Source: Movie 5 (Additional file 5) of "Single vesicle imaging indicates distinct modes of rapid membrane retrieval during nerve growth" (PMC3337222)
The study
The authors grow spinal neurons from stage 22 Xenopus laevis embryos in culture and film the growth cone, the motile tip of the extending axon, to study where and when surface membrane is taken back into the cell. Most of their films use brief pulses of membrane dye or fluorescent dextran with confocal microscopy; others use transmitted light only.

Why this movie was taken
It is a transmitted-light view of the shape changes of a growth cone, to set beside the dye films. It shows one growth cone in a single panel by differential interference contrast (DIC), with a 100x oil objective. No fluorescent marker is shown and no drug treatment is stated; cultures were normally on uncoated coverglass, 12 to 20 h after plating. Frames are 2 s apart (0.5 Hz), and the printed clock (minutes:seconds) runs from 00:00 to 01:50. Black arrows added by the authors mark filopodia of interest during parts of the movie. Scale bar 5 µm.

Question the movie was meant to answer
How do the filopodia of a growth cone behave over time, in relation to the neighbouring lamellipodia?

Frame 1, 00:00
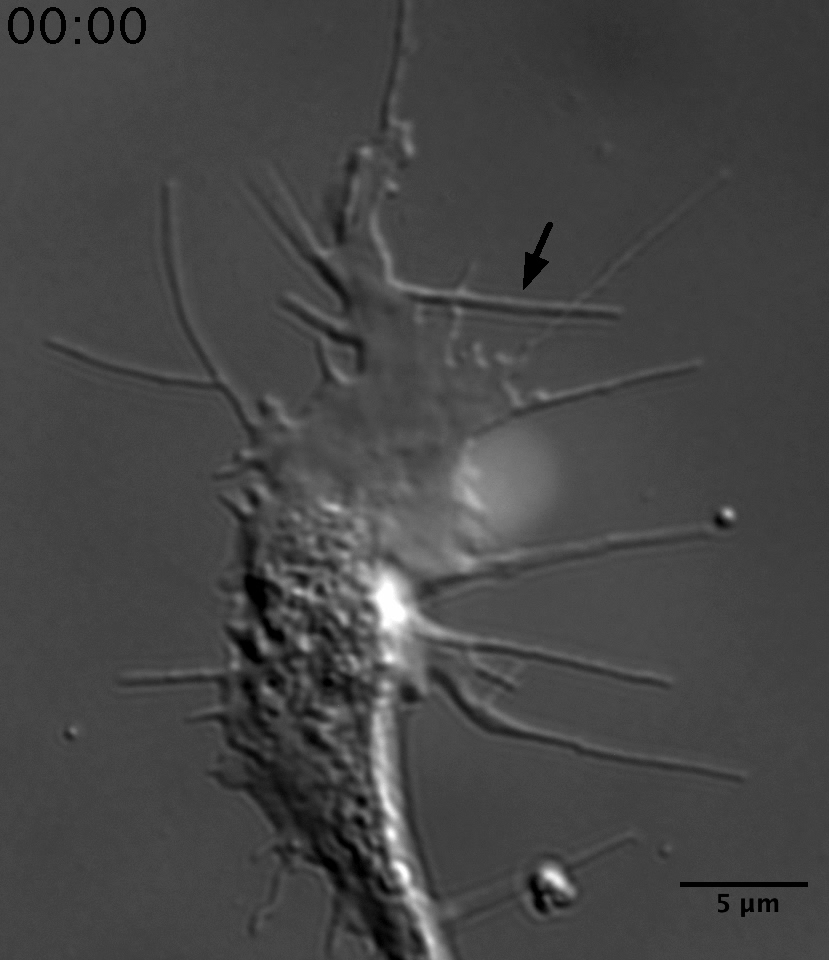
This growth cone is the motile tip of a frog spinal axon, caught in an actively exploring form. The axon shaft widens into a thick central domain, where DIC picks out densely packed granules, probably vesicles, mitochondria and other organelles delivered along microtubules. Ahead of it lies a thin, nearly smooth lamellipodium, too flat to hold many organelles. In growth cones generally, a branched actin network pushes such sheets forward, while filopodia contain parallel actin bundles that grow at their tips. Retrograde flow, partly driven by myosin II, carries the actin rearward, so advance or retraction depends on the balance between assembly, flow and grip on the substrate.

Filopodia radiate from the front and both flanks, several reaching about 8–10 µm, including the arrowed one beside the narrow leading extension. Most are fairly straight, consistent with stiff bundles or tension; some arise from the edge of the sheet, others near the thick central domain. Fine side threads near two flank filopodia may be small branches or remnants of a withdrawn veil.

The question is whether filopodia hold position, sweep sideways, shorten or merge as adjacent lamellipodia advance and withdraw. Each such change also demands adding, redistributing or retrieving surface membrane. A single frame cannot show which are growing.

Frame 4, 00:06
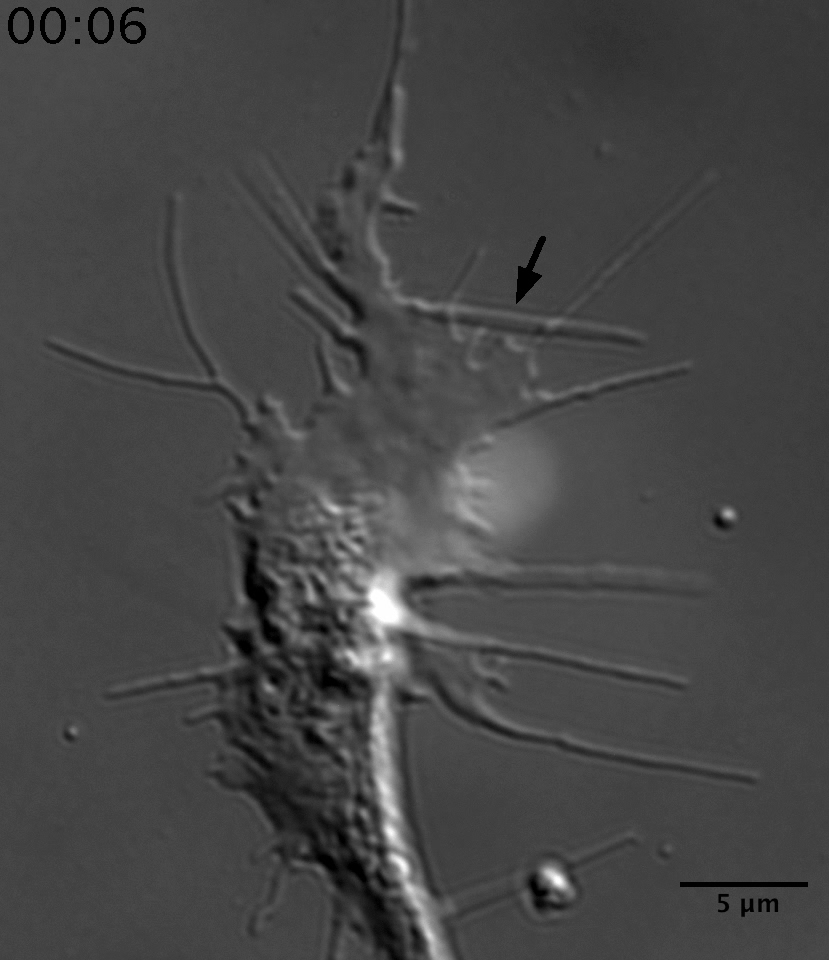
The growth cone swings and lengthens its filopodia within seconds, and neighbouring filopodia act independently. The right-flank filopodium just behind the lamellipodium pivots rearward about its base, its outer end moving roughly 2 µm in 6 s while its length barely changes. It leaves the nearby particle behind, so it was not held there, and its blurred outer end is probably off the glass. Such a pivot suggests actin flow or myosin pulling at its root rather than disassembly at its tip.

The arrowed filopodium also tilts rearward, its base slipping back while its tip advances, gaining roughly 1 µm. Net tip assembly probably outpaces retrograde flow there. The two filopodia behind the pivoting one lengthen slightly, while one on the opposite front flank shortens.

At the leading extension, a thin veil fills in beside the shaft, consistent with new branched actin, as a short side spike becomes clear. The central domain stays put, so this is peripheral remodelling rather than axon advance.

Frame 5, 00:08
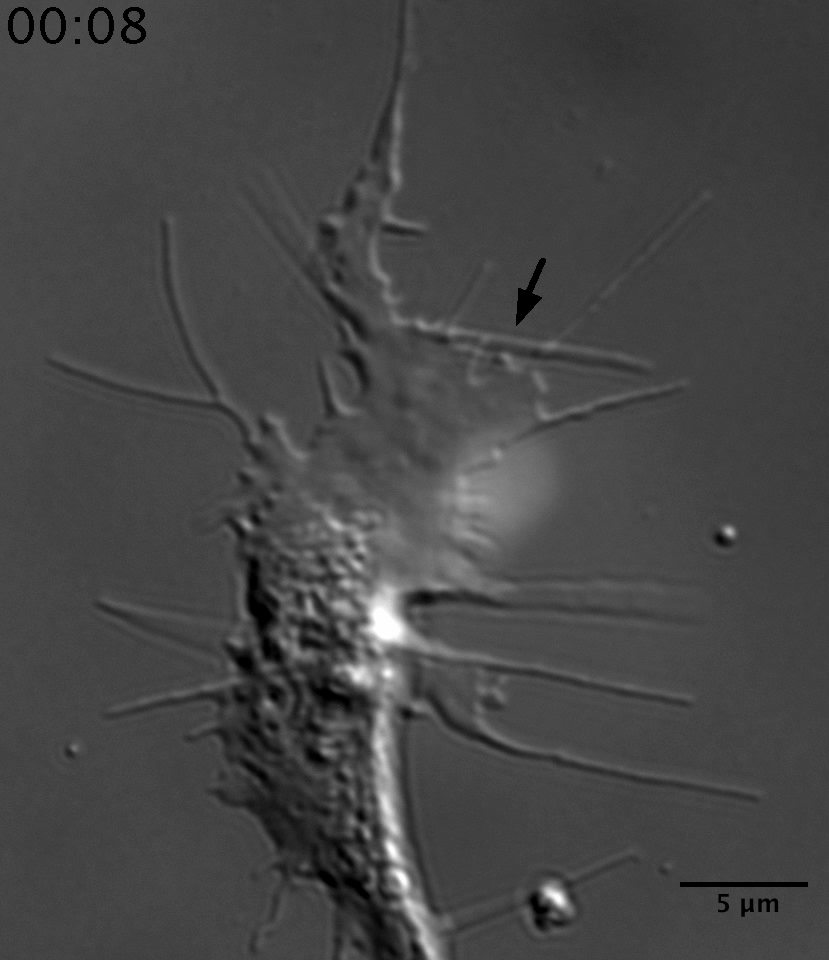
The growth cone's filopodia are moving in three dimensions as well as changing length. On the flank opposite the bright swelling, a slender V about 5 µm long appears within 2 s. In growth cones generally, actin assembly adds only a fraction of a micrometre in that time, so an existing filopodium, or two joined at their tips, probably swung into focus. The right-flank filopodium that pivoted earlier now looks broader and double-edged, most simply because it is further out of focus.

Growth is slower. Measured against particles on the glass, the arrowed filopodium gains roughly 0.3 µm and its outer end tilts slightly rearward while its base stays put, so tip assembly probably still exceeds retrograde flow. The leading extension's side spike lengthens similarly.

On the opposite front flank, a short filopodium gives way to a curled loop, perhaps by buckling or folding back. The fine threads between the two rear right filopodia now look more like the margin of a thin web than side branches.

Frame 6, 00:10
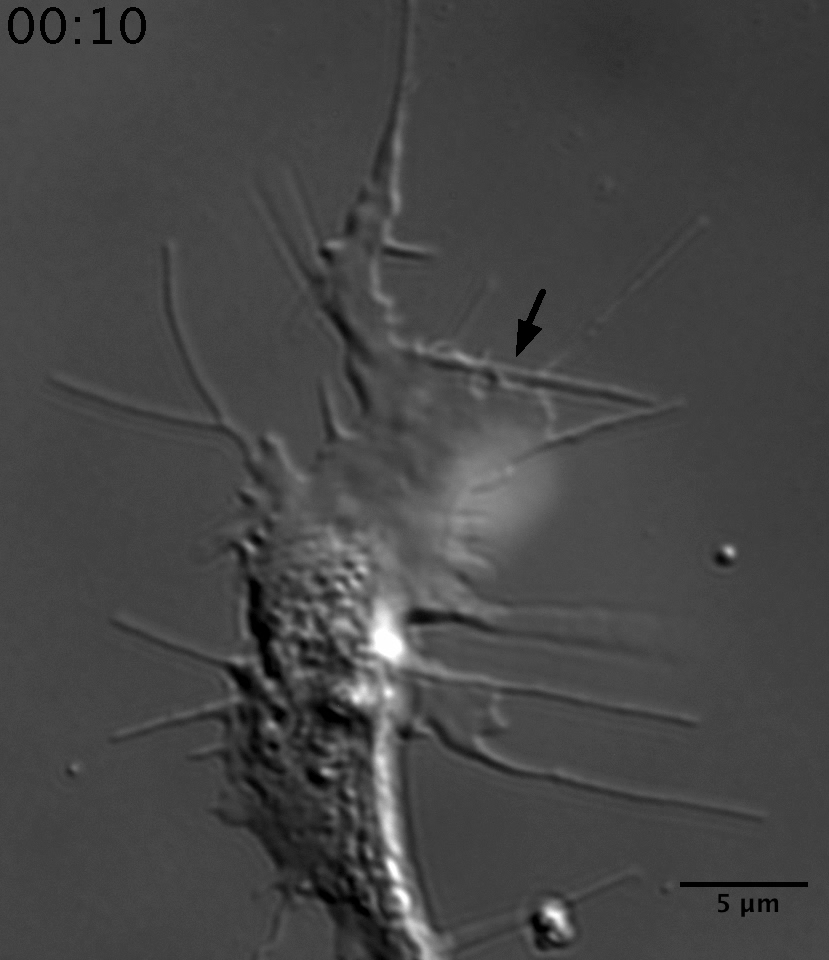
The arrowed filopodium swings into its neighbour. Relative to particles on the glass, its outer half shifts rearward by about 0.4 µm and its base by about 0.2 µm, while its tip gains only 0.2–0.3 µm, until it meets or crosses the next filopodium near that one's tip. The neighbour's shaft holds still, so the arrowed one does the moving, probably because actin flow pulls on its root while slow tip assembly continues. Whether the two adhere is unclear.

Between them, the lamellipodium's curled edge becomes smoother and seems to edge outward. The web behind the swelling smooths likewise, suggesting that folded membrane is flattening into sheet. Meanwhile the leading spike lengthens about 0.5 µm, while the swelling's blurred filopodium tilts further rearward.

The opposite flank's V is now a single sharp filopodium, about 0.5 µm shorter in reach, so it was probably one filopodium partly out of focus. The front-flank loop has opened, leaving a straight spike, so a transient membrane fold beside that spike fits better than a buckled filopodium.

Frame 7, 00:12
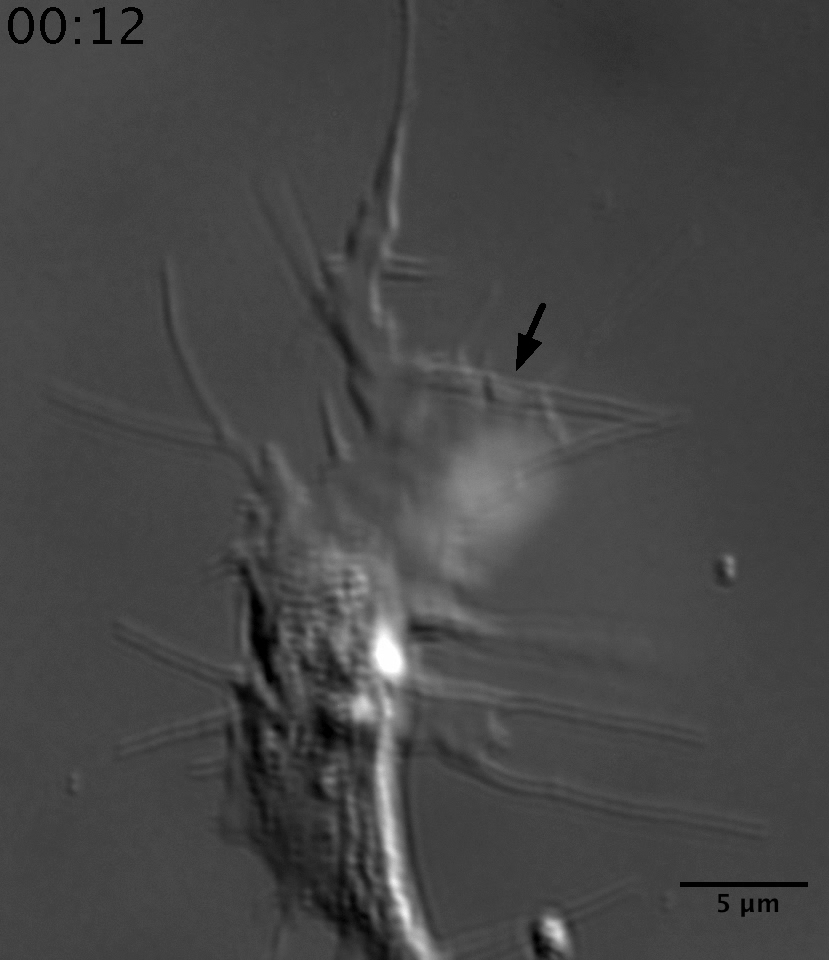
The growth cone keeps nearly the same overall shape over these 2 s. The whole scene, including the particles on the glass, shifts by about 0.5 µm and is doubled, so the paired lines are not splitting filopodia and the smeared central granules do not show organelle transport.

Relative to the particles, most filopodia hold their reach, so any growth or shortening is too small to resolve here. The arrowed filopodium and its neighbour still converge, and their outer ends now run together. The arrowed one may have slid or grown along the other, but the doubling hides where its tip ends, so adhesion remains unproven.

Between them, the bowed edge of the lamellipodium looks straighter, and its end beside the neighbour lies slightly farther out. This fits a thin sheet pulled taut or advancing between two filopodia, as actin assembly or membrane tension could produce, but the change is close to the blur and needs later frames to confirm it.

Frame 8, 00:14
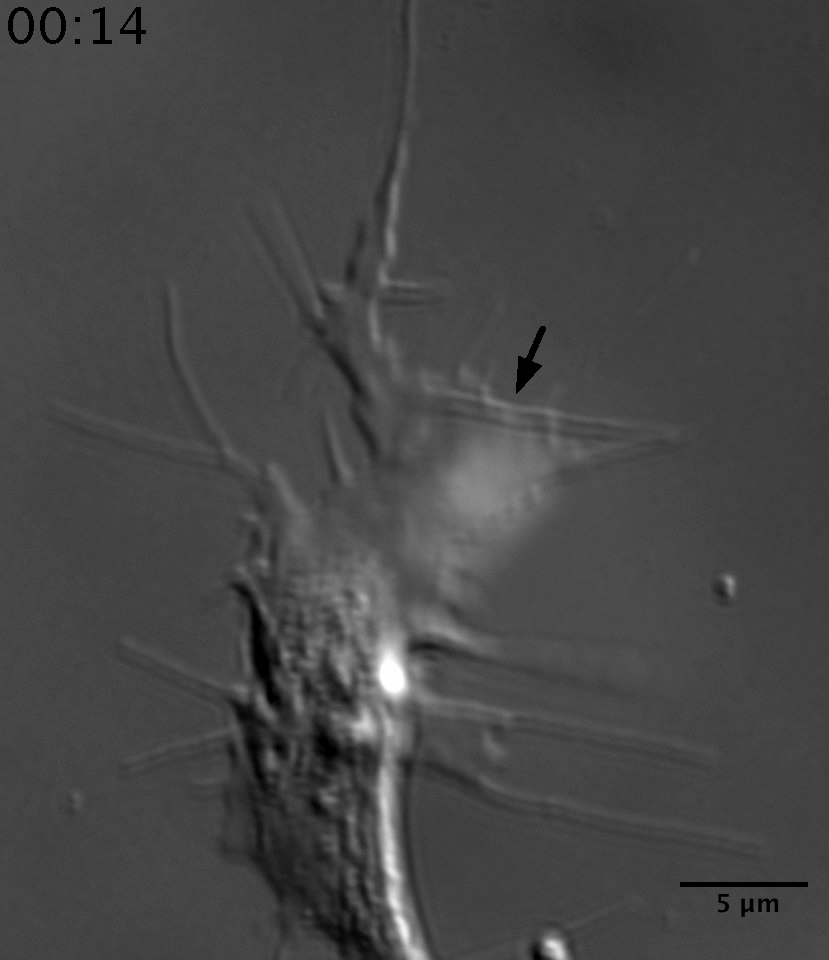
The arrowed filopodium and its neighbour keep closing on each other. Relative to the particles on the glass, their shafts have each shifted inward by a few tenths of a micrometre since 00:10, but the frame is again doubled, so it cannot show which moves more. The two bundles may be starting to zip together, or tension in the membrane between them may be drawing them in; overlap without adhesion still fits.

Their joined outer end shows no clear advance, so assembly at the arrowed tip may now only match retrograde flow. Short spikes of the sheet's front margin show faintly ahead of the arrowed shaft, as well as between the two filopodia. The filopodium may therefore no longer form the edge of the sheet but lie across it. Between the two filopodia the lamellipodium's edge holds its reach, so the wedge narrows by filopodial movement, without a clear advance of the sheet.

Elsewhere the right-flank filopodium just behind the swelling seems to lengthen by about 0.5 µm, while the one behind it holds, so individual filopodia remain independently controlled.

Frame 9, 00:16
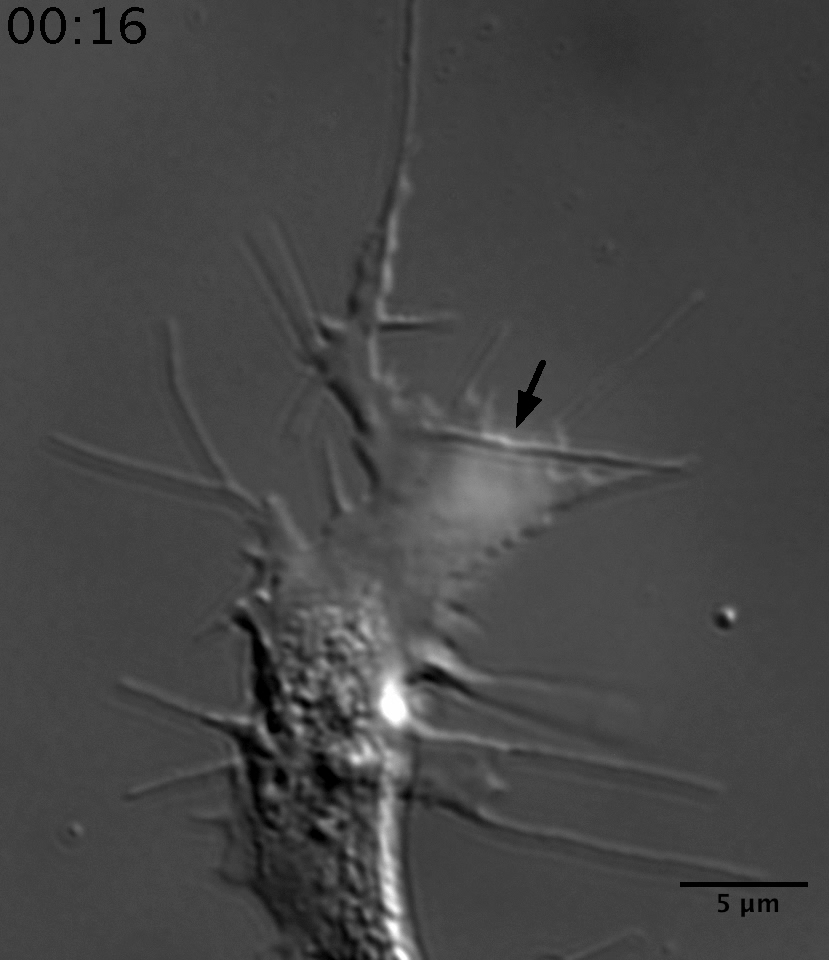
The growth cone has drawn its arrowed filopodium back across the lamellipodium. With the doubling gone, fine spikes of the sheet's front margin stand ahead of the shaft and sheet continues behind it, so the filopodium lies over or under the sheet rather than forming its edge. Its whole shaft, root included, has slid rearward by roughly 1.6–1.9 µm since 00:00, about 0.1 µm per second. Sliding of root and shaft together is what retrograde flow would do to a bundle anchored in it; in fibroblasts, such flow drives lateral drift of filopodial bundles (PMC7296148).

The outer end still runs together with the neighbour. Their joined tip has not clearly advanced and lies close to where the neighbour's own tip was at 00:10, so continued growth of the arrowed tip cannot be read from it. Contact lasting several frames favours adhesion without proving it. One very thin thread at the front, about 7 µm long, was already faintly visible, so it has probably just come into focus.

The two edges of the pivoting filopodium beside the swelling splay further apart although its surroundings sharpen. Most simply its outer part is lifting higher off the glass, though two separating filopodia remain possible.

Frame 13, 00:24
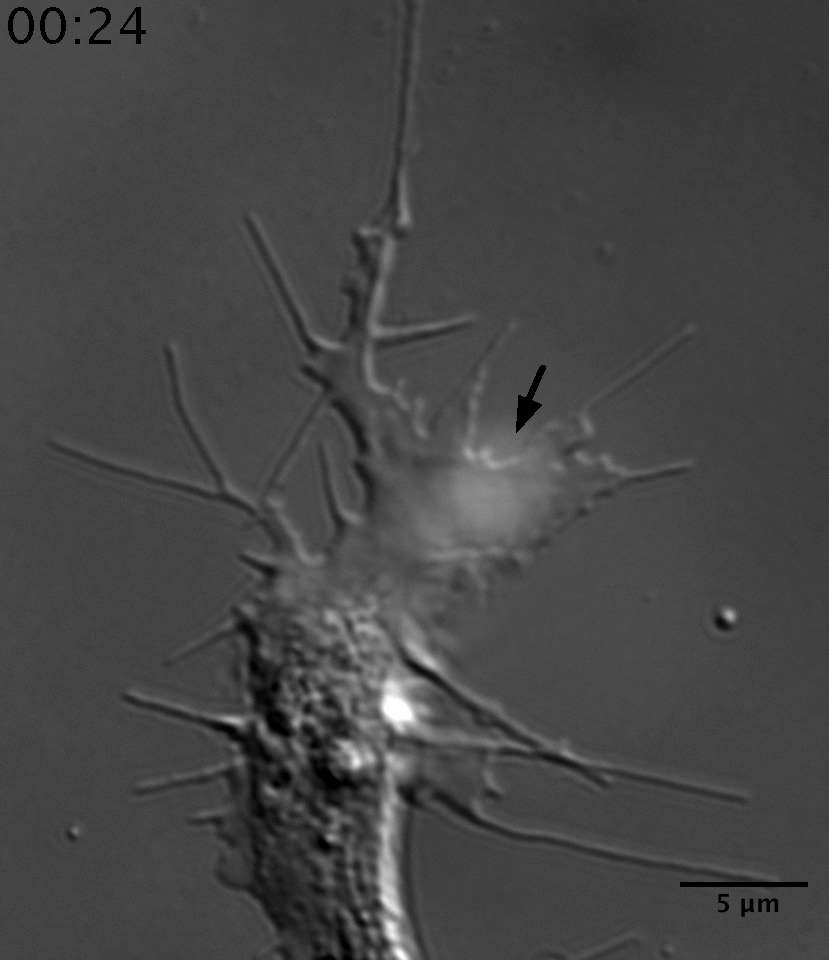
The growth cone loses the arrowed filopodium as a distinct shaft, while the lamellipodium it has swept onto persists. The shaft is still continuous at 00:20. By 00:22 its inner part has gone and only the outer 5 µm remains; by 00:24 the last 2–3 µm lines up with the neighbouring filopodium. Losing several micrometres in 2 s is too fast for ordinary disassembly from one end, so the bundle more likely merged into the sheet and neighbour, came apart along its length, or slipped out of focus. Where it lay, the margin is crinkled with short spikes and curls, as if slack membrane had been left there. That membrane could be flattened or internalised, though DIC cannot show endocytosis.

The pivoting flank filopodium swings rearward as it comes into focus, resolves as one shaft and crosses its neighbour near its own tip. On the opposite front flank, a thin filopodium from the base of the leading extension also comes into focus, lying rearward across to the flank filopodia, so swings out of the focal plane occur on both sides. The crossed right-flank neighbour lengthens by about 1 µm, as does the leading extension's side spike, so the filopodial loss is local.

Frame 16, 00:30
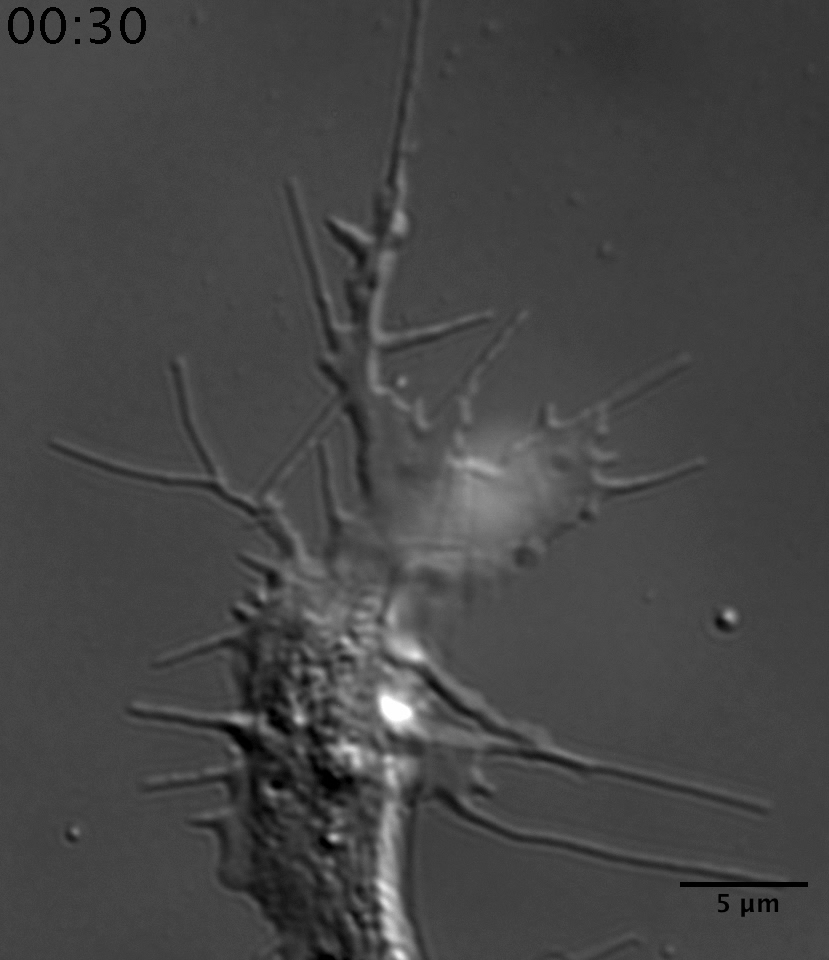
The growth cone's filopodia and lamellipodium keep rearranging together. On the right flank, the filopodium that swung rearward no longer shows a free tip beyond its crossing with its neighbour, and the two now run as one shaft. Meanwhile the neighbour's root broadens into a faint band and its outer tip gains about 1 µm. They have probably aligned or zipped together, with the root becoming veil, though defocus could also blunt the root.

Beside the lost arrowed filopodium, the crinkled margin recovers as a blunter edge bearing several short spikes, and the sheet fills out between them. Slack membrane is probably being reused in protrusion as well as possibly retrieved. The thin filopodium there tilts rearward, its tip moving about 1 µm. The sheet's rear margin clears from the central domain, opening a bay.

At the leading extension, another side spike grows over 1 µm, while the nearby filopodium swings forward and lengthens, so assembly continues locally.

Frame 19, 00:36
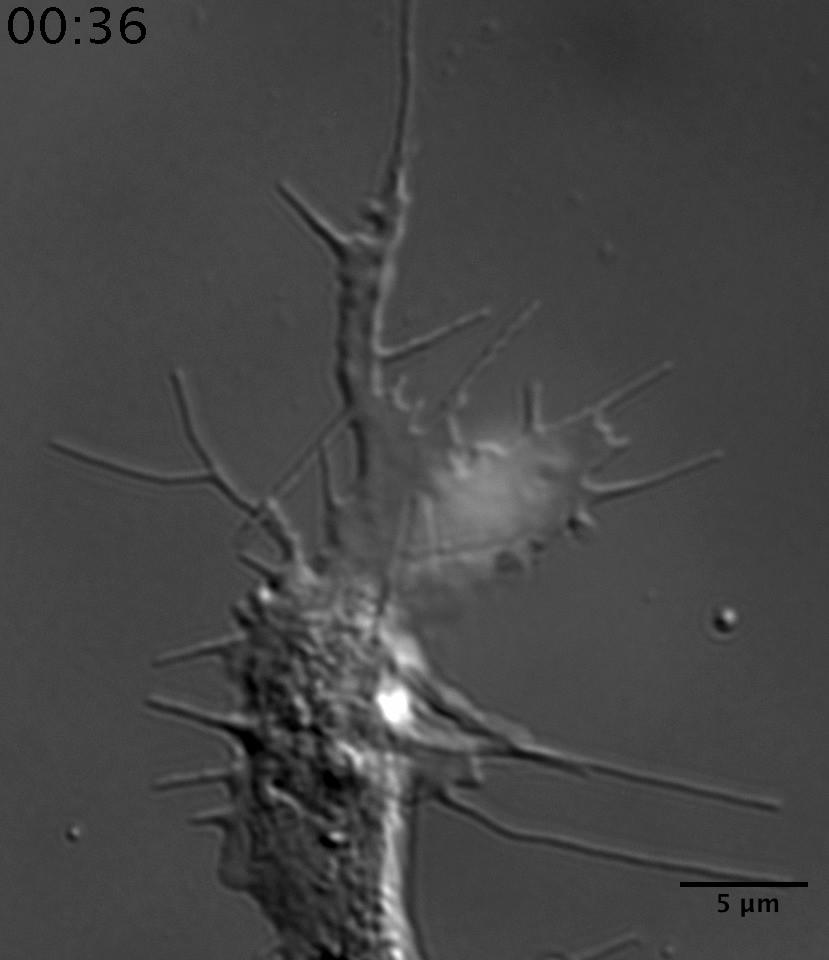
The growth cone converts a free filopodium into part of its leading extension. The extension's side spike reaches the neighbouring filopodium by 00:34, and by 00:36 the filopodium's inner half has become the extension's margin. Only about 3.5 µm remains free, now projecting from the spike's position, while its tip has hardly moved. This looks like lateral capture rather than shortening by tip disassembly: the bundles probably adhered and zipped together as membrane filled the gap.

On the right flank, the zipped filopodia show two strands at their shared root, so the bundles probably lie side by side there. The shoulder where they meet slips inward roughly 1 µm, as retrograde flow would carry it, yet their outer tip gains slightly.

The lamellipodium's far corner falls back while a front spike and two filopodia beside it lengthen, so sheet and filopodia remain uncoupled locally. Two opposite-flank filopodia shorten by 0.5–0.8 µm. Straight lines emerging within the sheet may be actin ribs or filopodia coming into focus.

